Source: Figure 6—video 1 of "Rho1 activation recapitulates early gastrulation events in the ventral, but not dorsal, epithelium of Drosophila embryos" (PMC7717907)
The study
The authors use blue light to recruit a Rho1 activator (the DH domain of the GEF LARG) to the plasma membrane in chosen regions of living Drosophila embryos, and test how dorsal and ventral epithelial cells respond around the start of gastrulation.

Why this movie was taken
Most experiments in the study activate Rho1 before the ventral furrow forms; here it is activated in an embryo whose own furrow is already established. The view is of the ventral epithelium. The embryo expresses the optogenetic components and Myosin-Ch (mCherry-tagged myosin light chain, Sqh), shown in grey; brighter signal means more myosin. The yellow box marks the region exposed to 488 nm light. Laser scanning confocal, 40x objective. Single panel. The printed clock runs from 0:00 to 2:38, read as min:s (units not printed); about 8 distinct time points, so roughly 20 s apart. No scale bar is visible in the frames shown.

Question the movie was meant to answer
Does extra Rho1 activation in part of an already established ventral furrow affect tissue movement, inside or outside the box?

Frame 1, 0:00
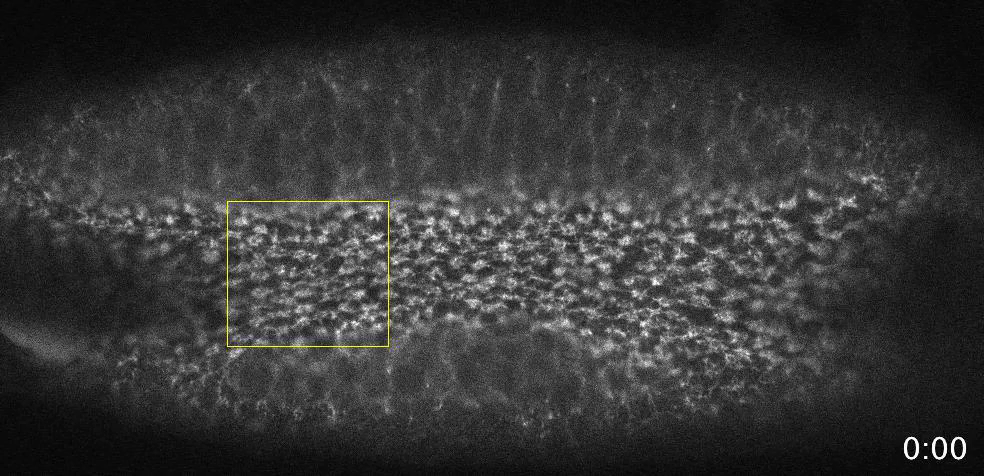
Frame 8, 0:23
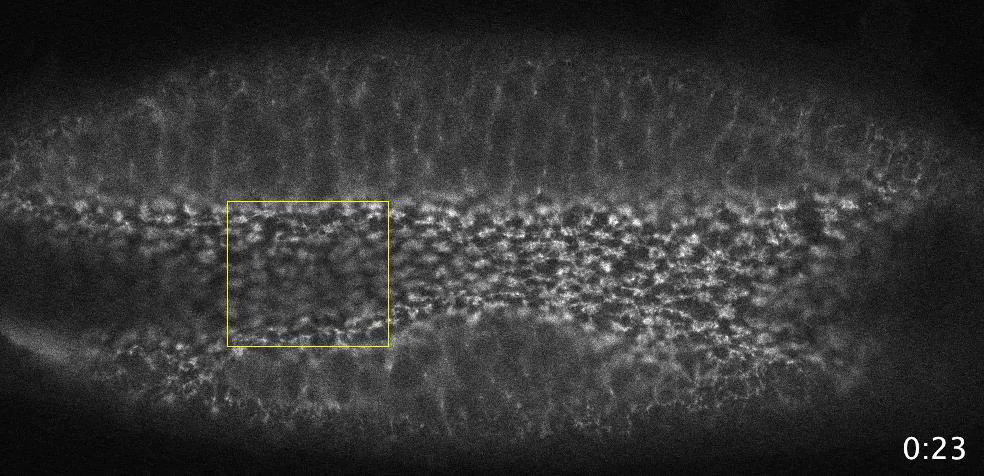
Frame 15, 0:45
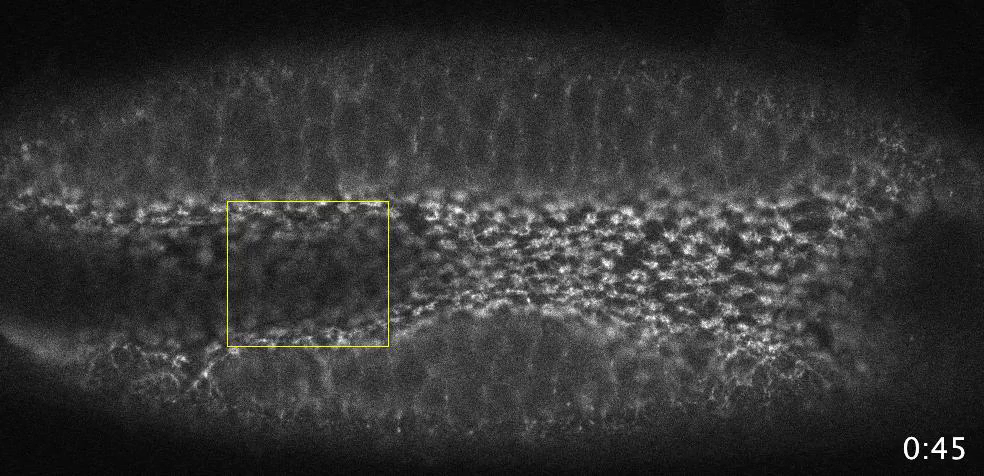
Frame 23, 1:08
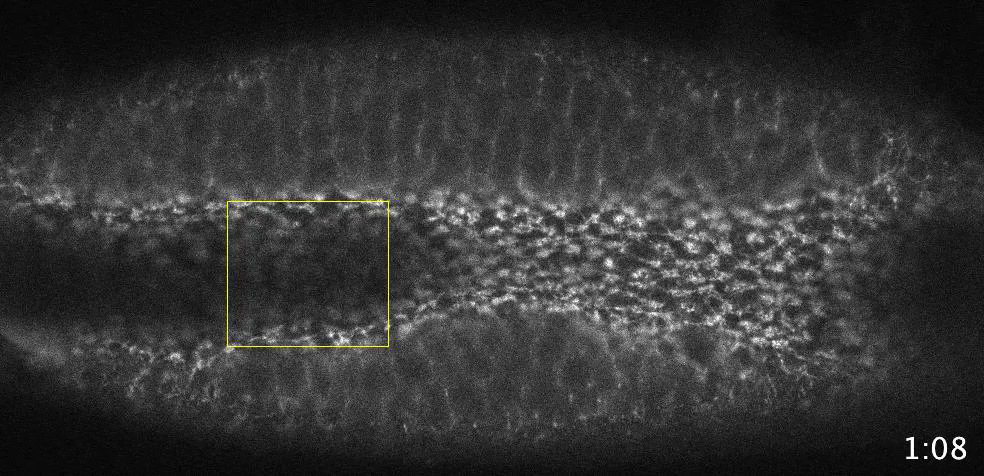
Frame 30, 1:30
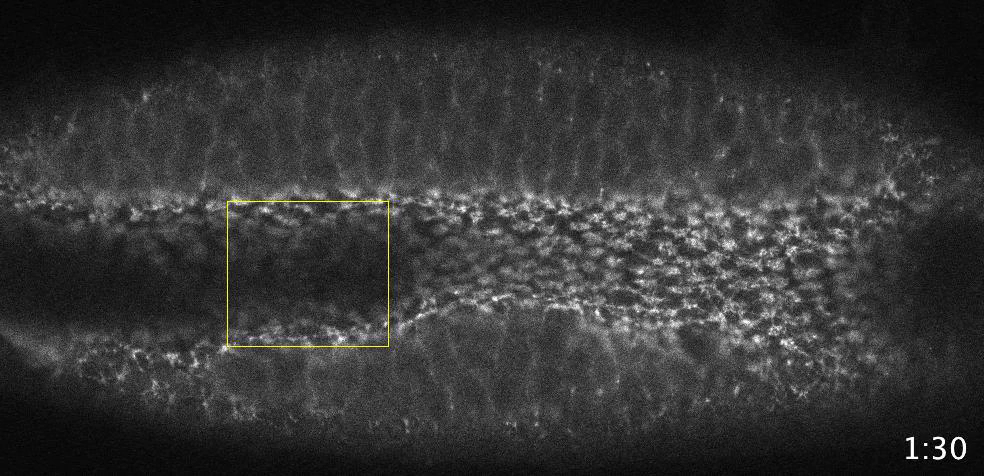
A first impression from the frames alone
The whole lit segment loses apical focus nearly together within one interval, with a step at the box edge. At 0:00 the boxed midline apices carry crisp myosin like the unlit trunk. By 0:23 they are blurred across the full box length, while unlit cells just past the edge stay crisp and the boxed flanks stay sharp. A natural front passing through might be expected to leave a gradient inside the box, as it does later in the unlit tissue. A near-uniform drop bounded by the box suggests that extra Rho1-GTP tips already tense, myosin-loaded cells inward in seconds, although contraction is usually thought close to its maximum there. Caveats: the mesoderm on the box's other side was already below focus, and the blur at 0:00 ends close to the box edge, so timing and box placement are confounded.

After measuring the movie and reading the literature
Lit furrow segment sinks early, as paper reports
When extra contraction is switched on with light in part of a fly embryo's folding belly tissue, the lit stretch drops out of focus together within about 23 seconds while most tissue next to it does not; the paper already reports this as locally accelerated folding.

The decisive controls are missing: no light-only embryo, no mid-trunk box, no depth view and one pre-light image. What follows is one embryo and one light-on event.

The ventral furrow forms when mesoderm cells load their tips with myosin and sink inward. Here the tips are loaded and a rectangle near one end is lit to activate more Rho1. The reader noticed that the lit stretch loses its crisp myosin all at once.

The pixels agree. Of the 60 frames, eight are independent. By 0:23, 15 of 15 midline tiles in the box had lost at least 30% of their texture (median left: 39%), against 1 of 15 next to the box and 0 of 24 farther along. The strongest step in the trunk lies at x=380-388 for all three filter settings, beside the box edge at 389. Inside the box at 0:23, one uniform drop fits better than a sliding front (error 1.14 against 3.33). The border is not ruled: row bands place it from x 347 to 413, and by 0:45 a fringe about 16 µm wide outside dims too, when a shifted front fits the wider profile slightly better (1.56 against 1.83). Lit flanks stay textured, though about 22% weaker after the first interval, so bleaching may contribute a little but cannot empty the midline.

The likeliest cause is light-driven acceleration of a furrow already under way (about 70%). A natural front would have covered about 32 µm in the first interval and 6 µm in the next, and natural furrows are described as deepest first in mid-embryo. Against this, tissue on the box's other side had already sunk, and unlit midline tissue later loses up to about 40% of its texture in one interval, against just over 50% in the box. I give a coincident front about 25%. Seen is loss of focus; inward movement and Rho1 as cause are inferred; added force in cells near maximal contraction is untested.

The paper states this result. It says local activation accelerates invagination, infers that Rho1 is rate-limiting, and shows this embryo at 0:00 and 0:45 in Figure 6 beside a second one; 3 of 5 embryos responded. It stresses spread beyond the box; the movie adds that the first drop keeps close to it. Related work folds dorsal tissue with light or blocks Rho1 during furrowing. What remains is a detail of timing in one embryo, not a new finding.

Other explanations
1. A natural front reached the box at that time (about 25%). For: the 0:00 gradient lies at the left edge of the box; the best unlit single-interval ratio is 0.59-0.60 against 0.42-0.49 in the box; a shifted profile fits the wide window at 0:45 slightly better. Against: it fits poorly inside the box at 0:23, and the border slows at the box edge. Light-sheet work describes natural furrows as deepest first in mid-embryo, not the order here, though tilt and curvature in one focal plane could alter that.
2. A snap already due by bistability, triggered by light: compatible with the best explanation, not separable here.
3. Bleaching, focus jump or display scaling as the main cause (under 5%). Against: flanks in the box remain textured and the ectoderm and unlit trunk are steady. For a small share: flank texture in the box fell about 22% in the first interval.

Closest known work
Nearest: PMC7717907 (source, opened in passages): same embryo, same acceleration, same rate-limiting inference. Left over: only the 0:23 profile across the box.
PMC6006163 (opened in passages): light-driven Rho signalling folds dorsal tissue; no existing furrow boosted.
PMC8896829 (opened in passages): Rho1 inhibition; folding becomes myosin-independent after a transition; opposite perturbation.
PMC9187723 (opened in passages): natural furrow deepest in mid-embryo and propagating to the poles; baseline for the rival.
PMC4683098 (abstract listing only): local inhibition of constriction; opposite perturbation.

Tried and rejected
Bleaching, focus jump and scaling as main cause. Step made by filter choice (3 of 3 settings agree). Front speeds after 0:45: sigmoid fits were unstable or disagreed between rows, so none are claimed. Local tracking recovered a known shift and showed unlit trunk in all 8 columns moving right, away from the box, by 1-6 px per interval up to 1:08; a stronger pull from the lit zone would not obviously predict that, but there is no pre-light baseline, so no inference is drawn. Texture in the box rises slightly late (3.3 to 4.5), unexplained.

